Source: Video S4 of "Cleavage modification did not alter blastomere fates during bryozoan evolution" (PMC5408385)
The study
The authors film living embryos of the marine bryozoan Membranipora membranacea in 4D, trace cells by hand, and compare their lineage, MAPK signaling and gene expression with those of spiral-cleaving animals.

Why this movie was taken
It is part of the basic cell lineage description. One untreated embryo (wt1), inside its fertilization envelope, is viewed from the animal pole under differential interference contrast (gray; no fluorescent marker) at 15 °C. Stacks of 40-60 optical slices were taken every 40 s and each time point was merged into one focused image. Overlaid cell models are a maximum projection, so tracked cells out of focus also appear. Colors mark descent from the four quadrants; the paper's figures use A green, B blue, C purple, D red, but the caption does not list colors. The meaning of the thin lines joined to circles is not stated; they are probably track links. Single panel, about 3 to 25 h post activation, played at 1000×. No scale bar given.

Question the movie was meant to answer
Where do the descendants of each of the four quadrants lie as the embryo develops?

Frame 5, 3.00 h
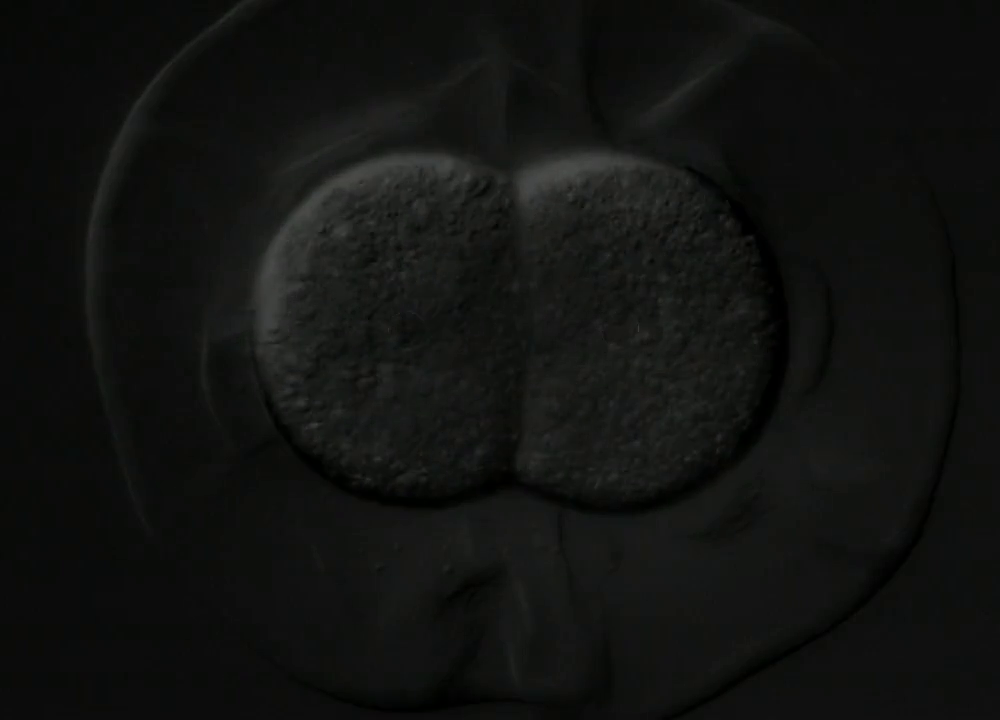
The embryo of *Membranipora membranacea* is at the two-cell stage: first cleavage has split the egg into two blastomeres of about the same size, AB and CD by lineage convention. They press together along a broad, nearly straight contact, with shallow notches where the furrow meets the surface, so the cleavage looks equal. Their cytoplasm is packed with granules, probably mostly yolk, which give much of the contrast in this unlabelled embryo. Neither cell shows a new furrow. The frame is dim, and nuclei and spindles cannot be made out, so their place in the cell cycle stays open.

The fertilization envelope stands well away from the cells, leaving them a wide, wrinkled chamber in which to divide.

Known work gives the normal course: eggs are activated at release, the first two divisions run along the animal-vegetal axis and set up quadrants A to D, and later divisions build a ciliated, feeding cyphonautes larva. In spiral cleavers, oblique spindles offset the quartets and often one quadrant, D, acts as organizer; bryozoans instead cleave in a biradial pattern. Tracing every descendant will show where each quadrant's progeny end up, and whether fates match those of spiral cleavers despite the different geometry.

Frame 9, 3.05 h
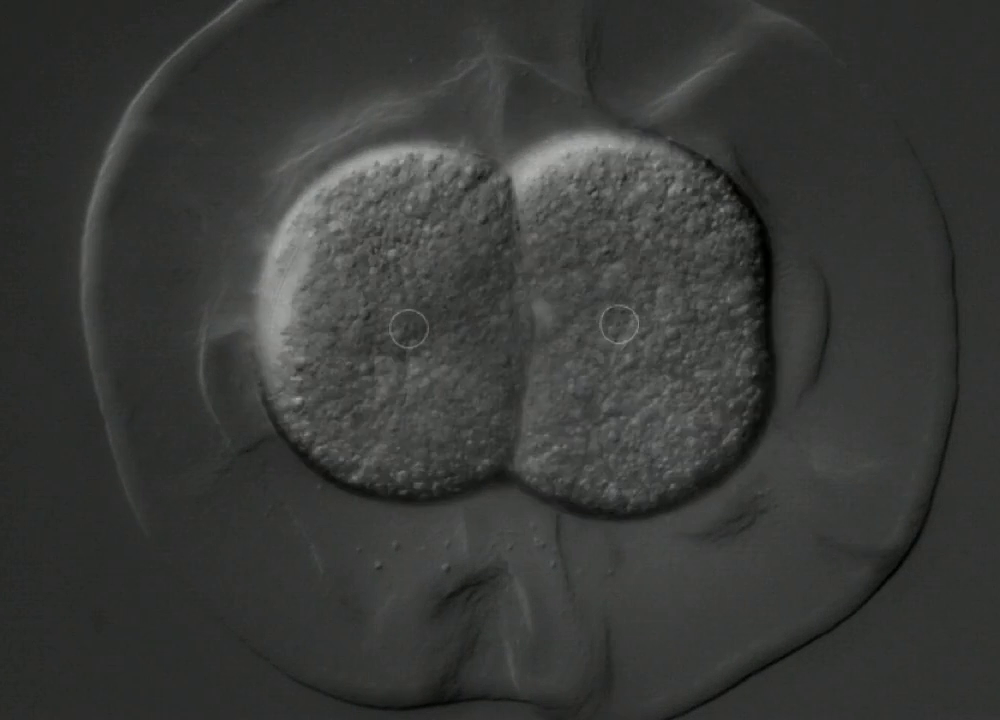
The embryo is still at the two-cell stage, but one blastomere is probably already in mitosis and preparing for second cleavage. Within about three minutes this cell has lengthened parallel to the shared contact and narrowed across it, and its free side has flattened. Its sister has changed much less. Cells commonly stretch along the spindle axis in anaphase, so a spindle lying parallel to the first cleavage plane would explain the change and would place the next furrow at right angles to it. The spindle itself is hidden by granules and no furrow has begun; a cortical contraction or slight rolling of the cell could also contribute. If it is mitosis, the sisters may be slightly out of step.

Each blastomere carries one tracking circle near its centre, with no quadrant identity yet, as expected before AB and CD divide. A small clear patch at the mid-contact could be a gap between the cells or a polar body; the frame cannot decide. The overall brightening is only the movie fading in.

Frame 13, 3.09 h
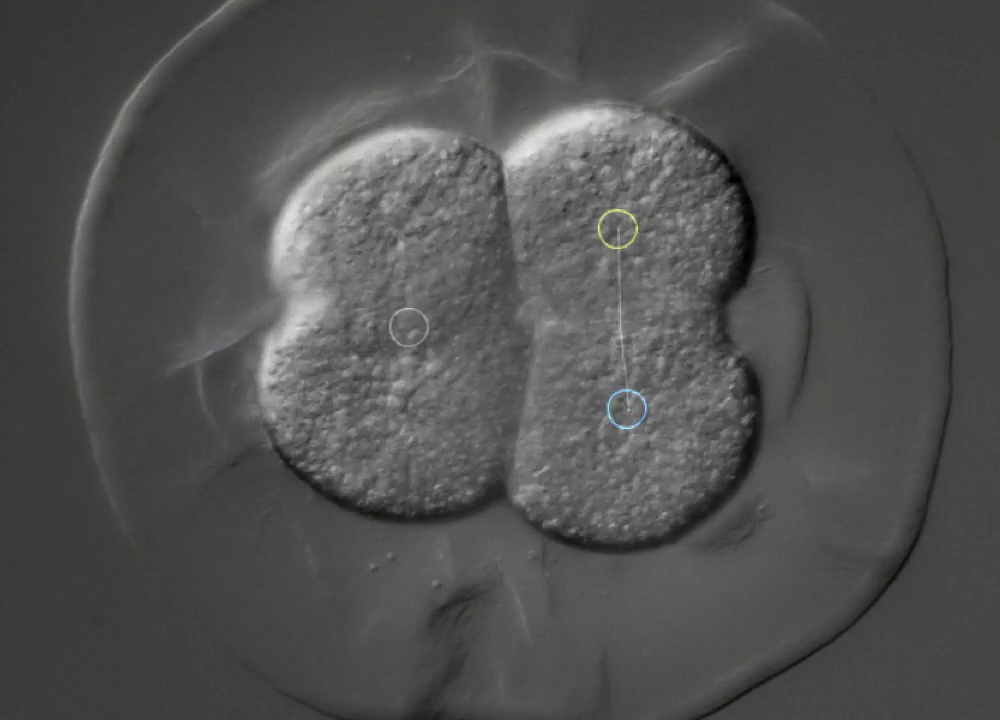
Both blastomeres have entered second cleavage, which supports the spindle orientation inferred earlier. Over about two minutes each has lengthened parallel to the first cleavage plane, and a notch has formed midway along its free side. The two furrows lie nearly opposite each other and at right angles to the first division, with roughly equal lobes on either side, so four similar quadrants are being set up. An actomyosin ring, positioned by the anaphase spindle, probably drives the furrows, but neither is visible here. Cytoplasm still joins the lobes.

The cell that stretched first has had its track split in two. The markers suggest A and B, so it is probably AB and its sister CD. CD keeps one track although it is furrowing too, so any lag is short. The shared contact now bends into AB at its midpoint, perhaps because AB is also being pinched there. The small clear structure persists at this bend, its identity still unresolved.

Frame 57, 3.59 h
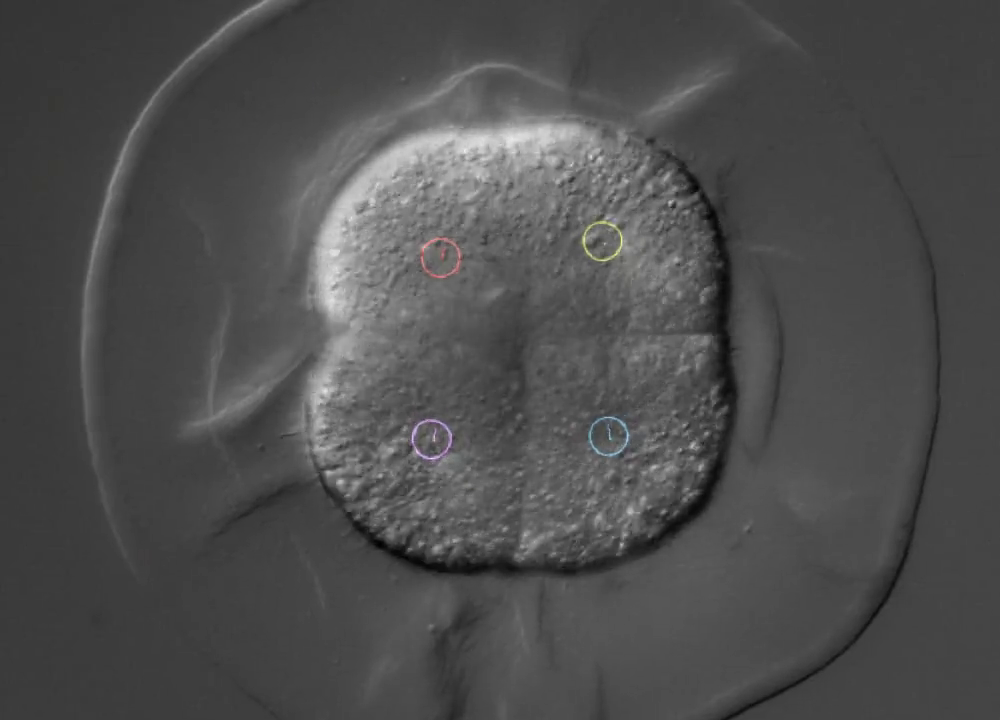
The embryo has reached the four-cell stage, and its blastomeres have settled into close contact. Second cleavage finished within about five minutes: CD split too, so its lag behind AB was brief, and the four daughters rounded up with deep clefts between them, as dividing cells do while their cortex is tense. Over the next 25 minutes they flattened against one another until the lobed outline became a rounded square. Falling cortical tension and adhesion between the cells probably drive this, though neither is visible.

The tracks now assign A, B, C and D in clockwise order. The cells are similar in size and show no spiral twist, so nothing visible here singles out D. No new furrow has appeared. The slightly smaller footprint could reflect packing, or lengthening along the animal-vegetal axis ahead of third cleavage, which this view would foreshorten.

The small clear structure looks like a discrete round body where the four cells meet, which favours a polar body marking the animal pole over a gap.

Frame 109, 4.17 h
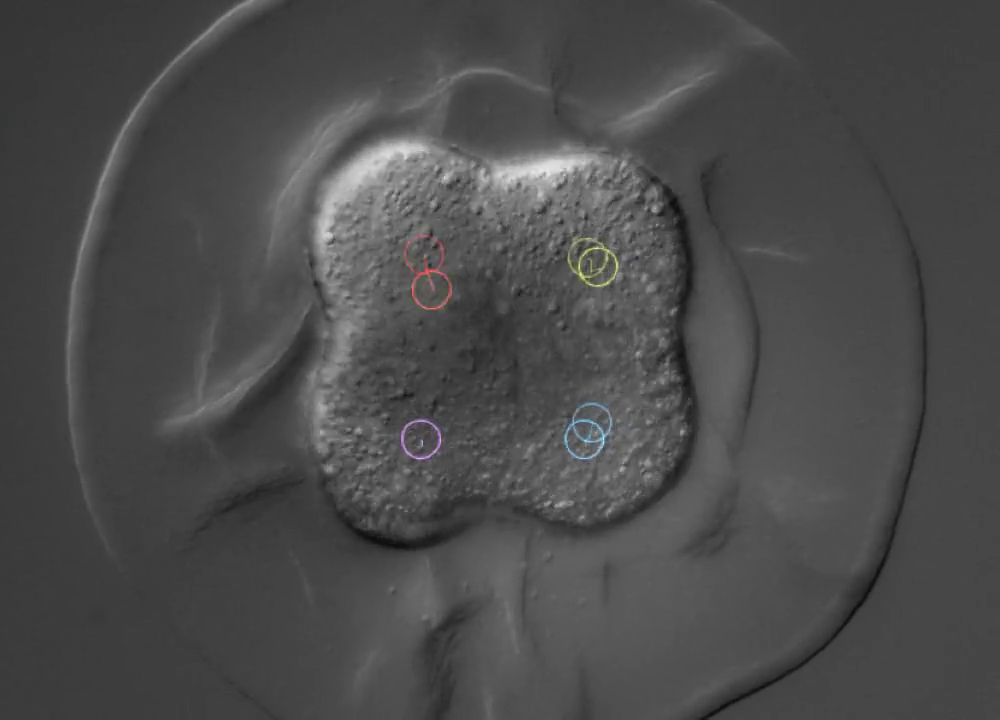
The embryo is entering third cleavage, about an hour after the second. For most of the interval the four blastomeres stayed flattened together. In roughly the last ten minutes they rounded up, reopened the clefts between them and shrank in outline, as expected if mitotic cells stiffen their cortex and then lengthen along the animal-vegetal axis, toward the viewer.

The tracks of A and B split first, D's followed about three minutes later, and C still has one. The AB half therefore leads again, as it did at second cleavage. The daughter markers largely overlap or lie close together, so the spindles are probably near-vertical, separating animal from vegetal daughters; an equatorial furrow would be hidden in this view. The three offsets point broadly the same way instead of rotating around the axis, which fits a slight tilt of the embryo better than spiral cleavage. D's larger separation does not mean it is further ahead, because it split after A and B; its markers may simply have been placed early in anaphase or show more tilt.

The small clear body at the four-cell junction is no longer recognizable, so my polar-body reading remains unconfirmed.

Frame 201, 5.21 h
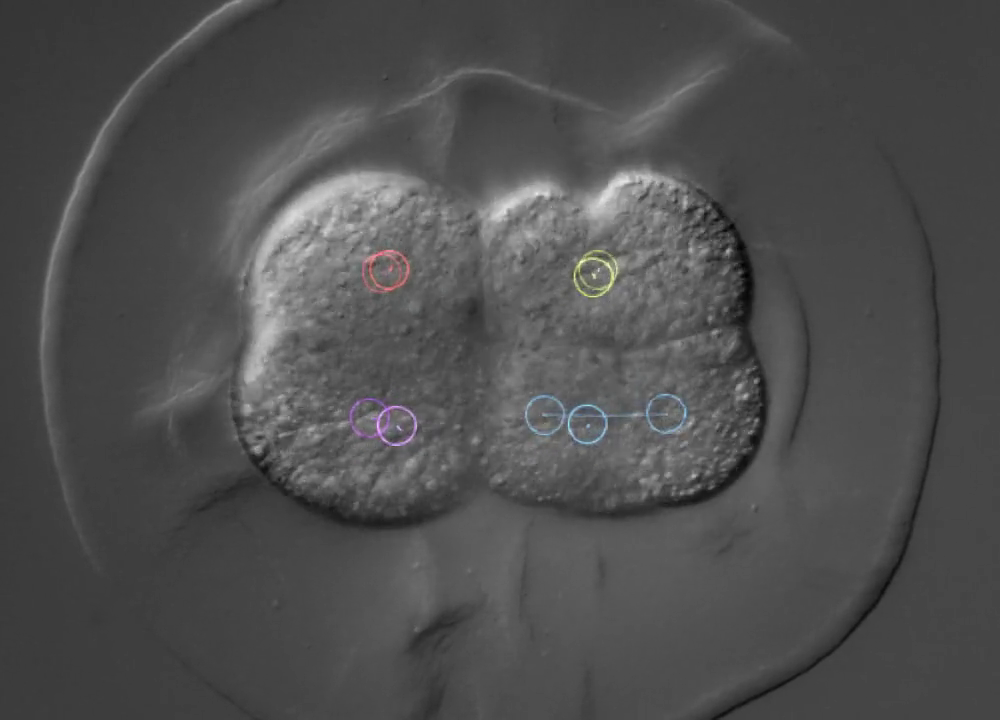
The embryo has completed third cleavage and is entering the fourth. C split within ten minutes of the other quadrants, giving eight cells. Each quadrant's two markers soon lay almost stacked, without a consistent twist, which fits an animal tier directly above a vegetal tier rather than spiral cleavage. D's wide offset vanished quickly, so it was no lasting sign of quadrant difference.

The cells flattened together for about half an hour, probably through interphase. The AB and CD halves then rounded apart along the first cleavage plane, likely from rising mitotic cortical tension. In the last ten minutes both halves lengthened away from that plane. A has a notch on its free side, and one of B's two cells has separated markers along the same axis. Parallel spindles perpendicular to the first cleavage plane would explain this and produce biradial symmetry. C and D have widened but show no furrow, so AB may lead slightly. A's markers remain stacked despite its furrow, so the tracks cannot time this precisely.

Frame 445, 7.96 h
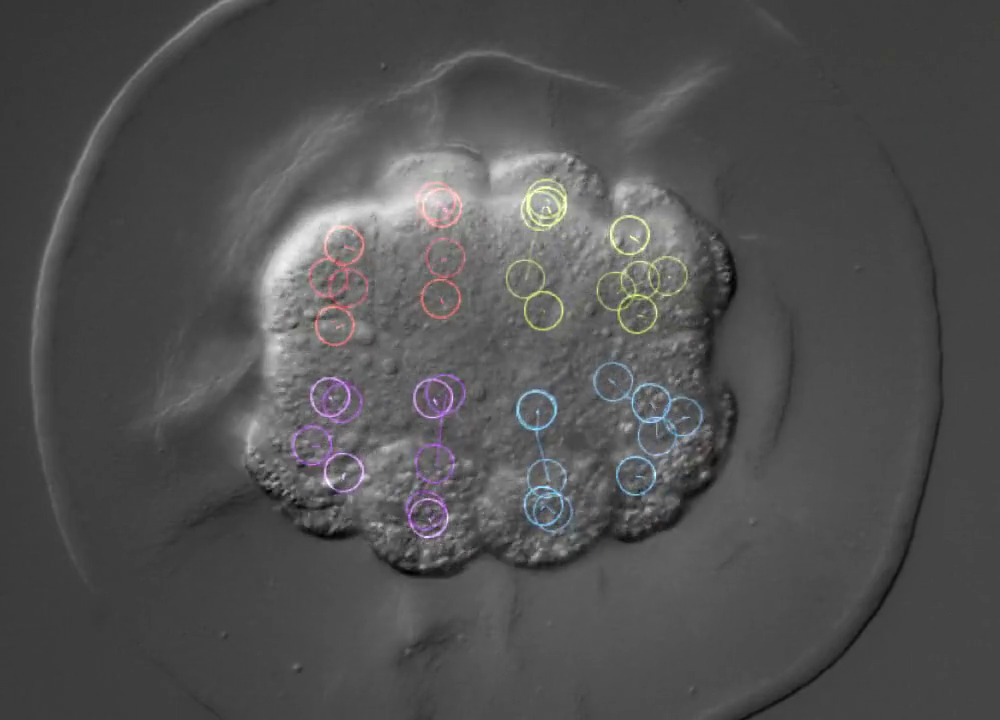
Two rounds of division have produced a biradial blastula-like embryo of about 32 cells, and a sixth round is probably beginning. Fourth cleavage finished in all quadrants within half an hour, confirming the parallel spindles proposed earlier. It gave four columns across the AB-CD axis, with animal and vegetal cells stacked.

After a quieter phase, fifth cleavage began near 6.45 h in the end-column cells of A and B. The middle columns followed within minutes and C's and D's end cells shortly after, so AB leads again. In the two middle columns the daughters separated parallel to the first cleavage plane, some bulging beyond the margin, so the oblong embryo became rounder. In the end columns the markers stayed bunched, suggesting steeper divisions along the animal-vegetal axis, although tilt could mimic this. Spindle direction therefore seems to depend on position within the embryo, perhaps through cell shape or contacts.

Now the marginal cells are rounding up, end-column markers are spreading, and A and B show a few extra tracks, which fits asynchronous entry into division. Each quadrant's descendants still form one coherent sector, mirrored across both early cleavage planes; D remains indistinguishable by its layout.

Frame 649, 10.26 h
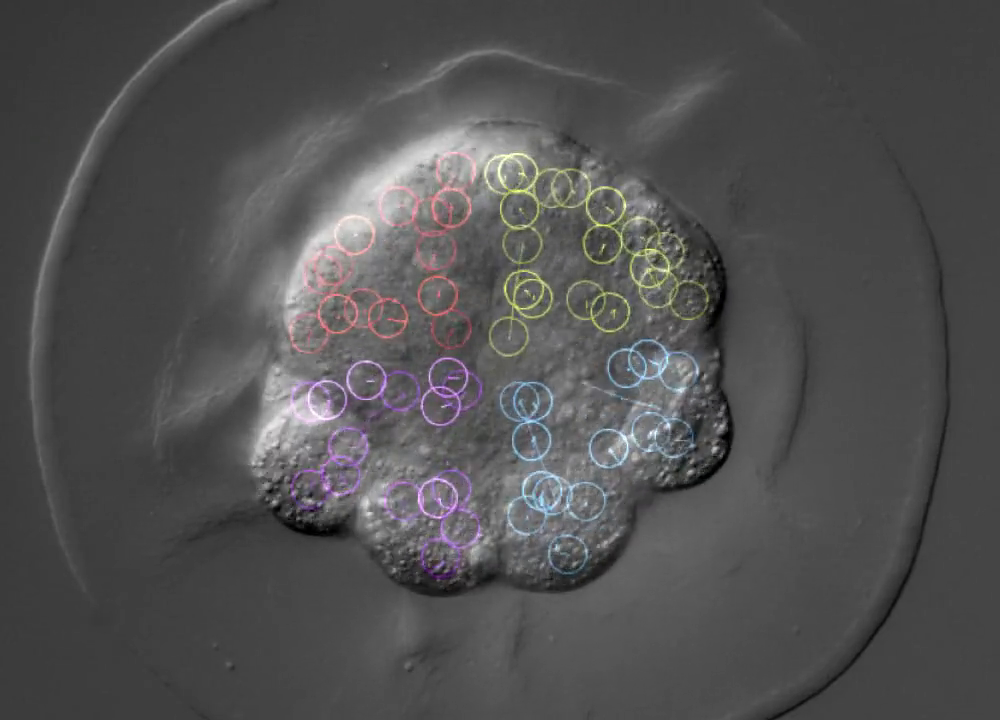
The embryo has worked through most of its sixth division round, reaching more than 60 tracked cells, and some cells are entering a seventh. Division is now staggered. From about 8.3 to 9.5 h marginal cells divided largely along the rim, and daughters from the middle columns moved toward the end columns, so each quadrant's outer descendants came to form an arc. Meanwhile the cells flattened together and both early cleavage planes showed as continuous seams. Since about 9.9 h, inner cells near the animal pole have separated daughters parallel to the first cleavage plane.

The end-column animal cell, between pole and rim, has divided in A and is dividing in B and C at about 10.2 to 10.3 h, but its counterpart in D is still single. Large granular cells at the C and B margin have just rounded into lobes, probably entering mitosis, and A's outer corner bulged shortly before; D's margin alone stays smooth. D may therefore be falling behind the other three quadrants, although tilt could also hide lobes on its side.

The quadrants still abut without mixing, though their mirror symmetry is less exact. Any inward movement at the vegetal pole would be hidden here.

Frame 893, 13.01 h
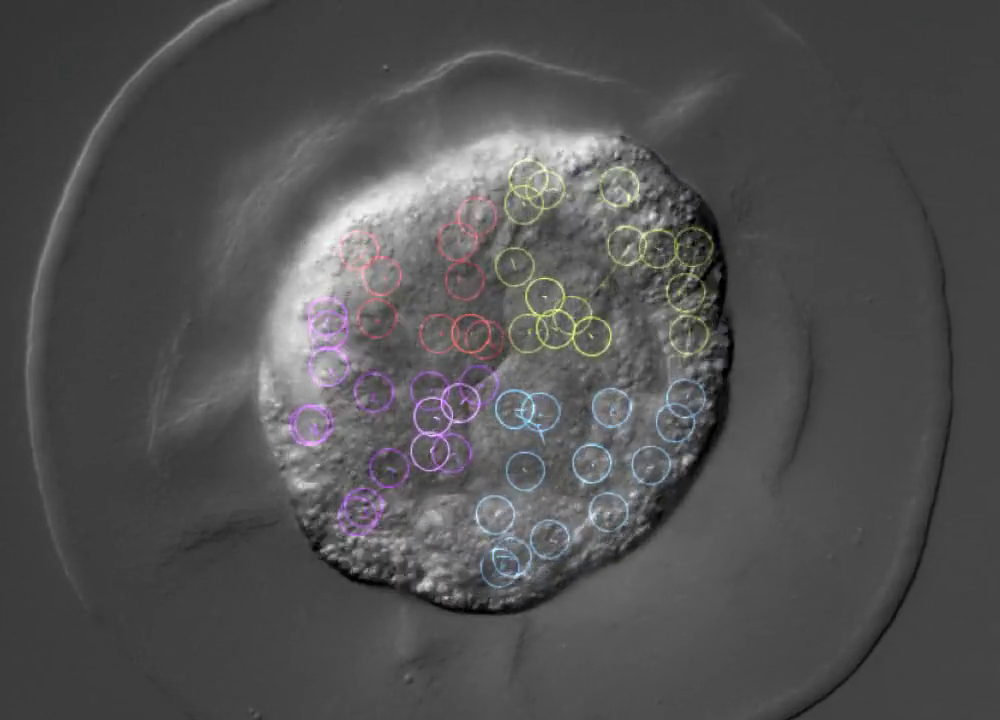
The embryo is still cleaving asynchronously, and D has fallen clearly behind the other quadrants. The end-column animal cell that A, B and C divided near 10.2 to 10.3 h stays single in D until about 12.0 h, roughly 1.7 h later. A second untreated embryo in the same study shows a similar delay, so it is not a quirk of this one. D, so far indistinguishable by layout, now breaks the biradial symmetry through its timing. A longer cell cycle in this lineage is the simplest reading, but nothing here shows its cause.

At the margin, the C and B lobes sank back into a smooth outline within half an hour, as expected after mitosis. New bulges appeared at the margins of C, B and A near 11.2 h, at D's outer corner by about 12.1 h, and again near the C-B border.

Fewer cells now carry circles, most obviously in D. Tracing of some lineages has probably stopped, so the counts no longer estimate cell number and imply no cell loss.

From about 12.3 h the four sectors and the central seam shift clockwise together by roughly 5 to 10 degrees, which suggests the whole embryo turned rather than the quadrants mixing. The cause is not visible.

A smoother animal field now lies inside a granular rim. Vegetal internalization would remain hidden.

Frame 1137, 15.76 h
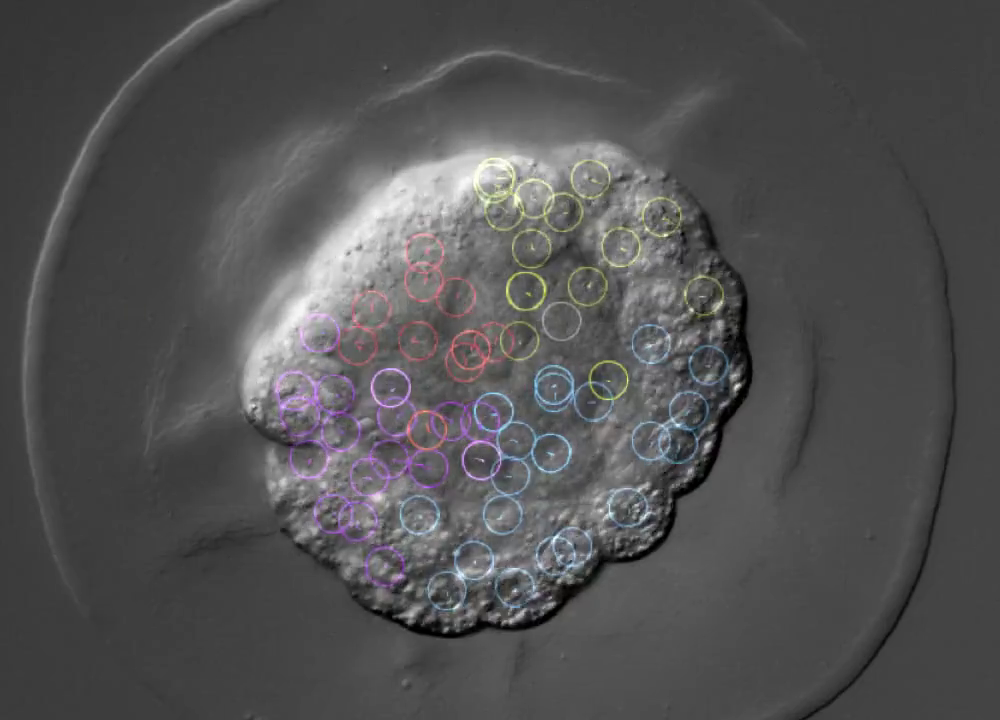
The marginal cells have gone through another wave of division, which probably replaces large vegetal cells with a ring of smaller ones. A granular lobe at the A-B border swelled near 13.5 h and sank back within half an hour, as mitotic cells did earlier. From about 14.4 h the A and B margin became scalloped, and the scallops lasted more than an hour. B's tracks rose from about 13 to 20 and its paired outer markers spread along the rim, so successive divisions are the simplest cause, although lasting changes in cell shape could add to it. C's outer tracks also spread, and a lobe is now bulging there. D's outer margin stays smooth but carries few tracks.

B's descendants now interlock with A's, while the overall layout holds. Two markers with new colours, one in C's area and one near A and B, have unclear ancestry, and either may lie deep.

A's outer cells shifted back toward D, so the earlier clockwise turn was not steady rotation, which weakens my ciliary idea.

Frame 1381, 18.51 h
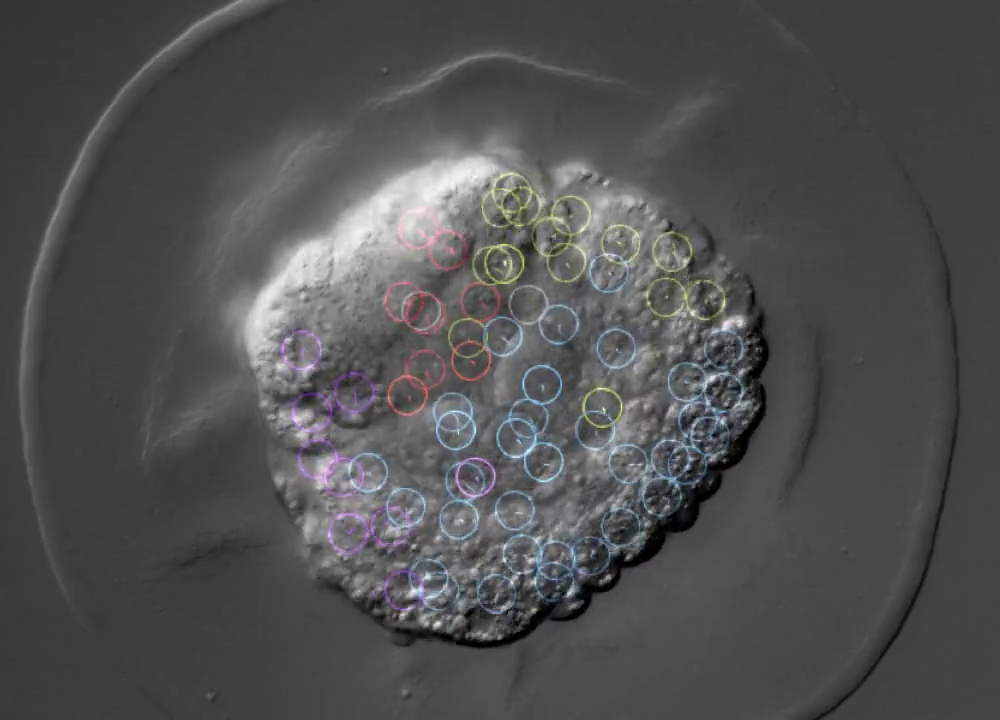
The embryo is subdividing its margin into a row of small, closely packed cells, furthest advanced in B, while D's sector begins to separate from its neighbours. B's tracks rise from about 20 to 33, and its few broad scallops give way to many small knobs by 18.1 to 18.5 h, which fits repeated divisions along the rim. This row may become the larva's ciliated band (corona), but no cilia are visible.

By about 16.3 h a cleft marks the A-D border, and by 16.7 h a lobe with a second notch stands on C's side. Both indentations are clear again at 18 h and flank a smooth D margin, so D's region is being set off as a block well before it changes shape strongly. Differential tension or cell packing could cause this; neither is visible. C's margin also breaks into finer lobes, and D's edge turns uneven from about 17 h.

B's descendants reach further into A's and C's sectors, with one track moving steadily toward A's rim, so the quadrant borders are interlocking as cells rearrange or the surface shifts.

C's inner markers vanish around 17.1 to 17.6 h. Because the overlay also shows deep cells, ended tracing explains this better than internalization.

The odd-coloured marker in C's area now lies beside D's inner group, suggesting D descent; the one near A and B stays unresolved.

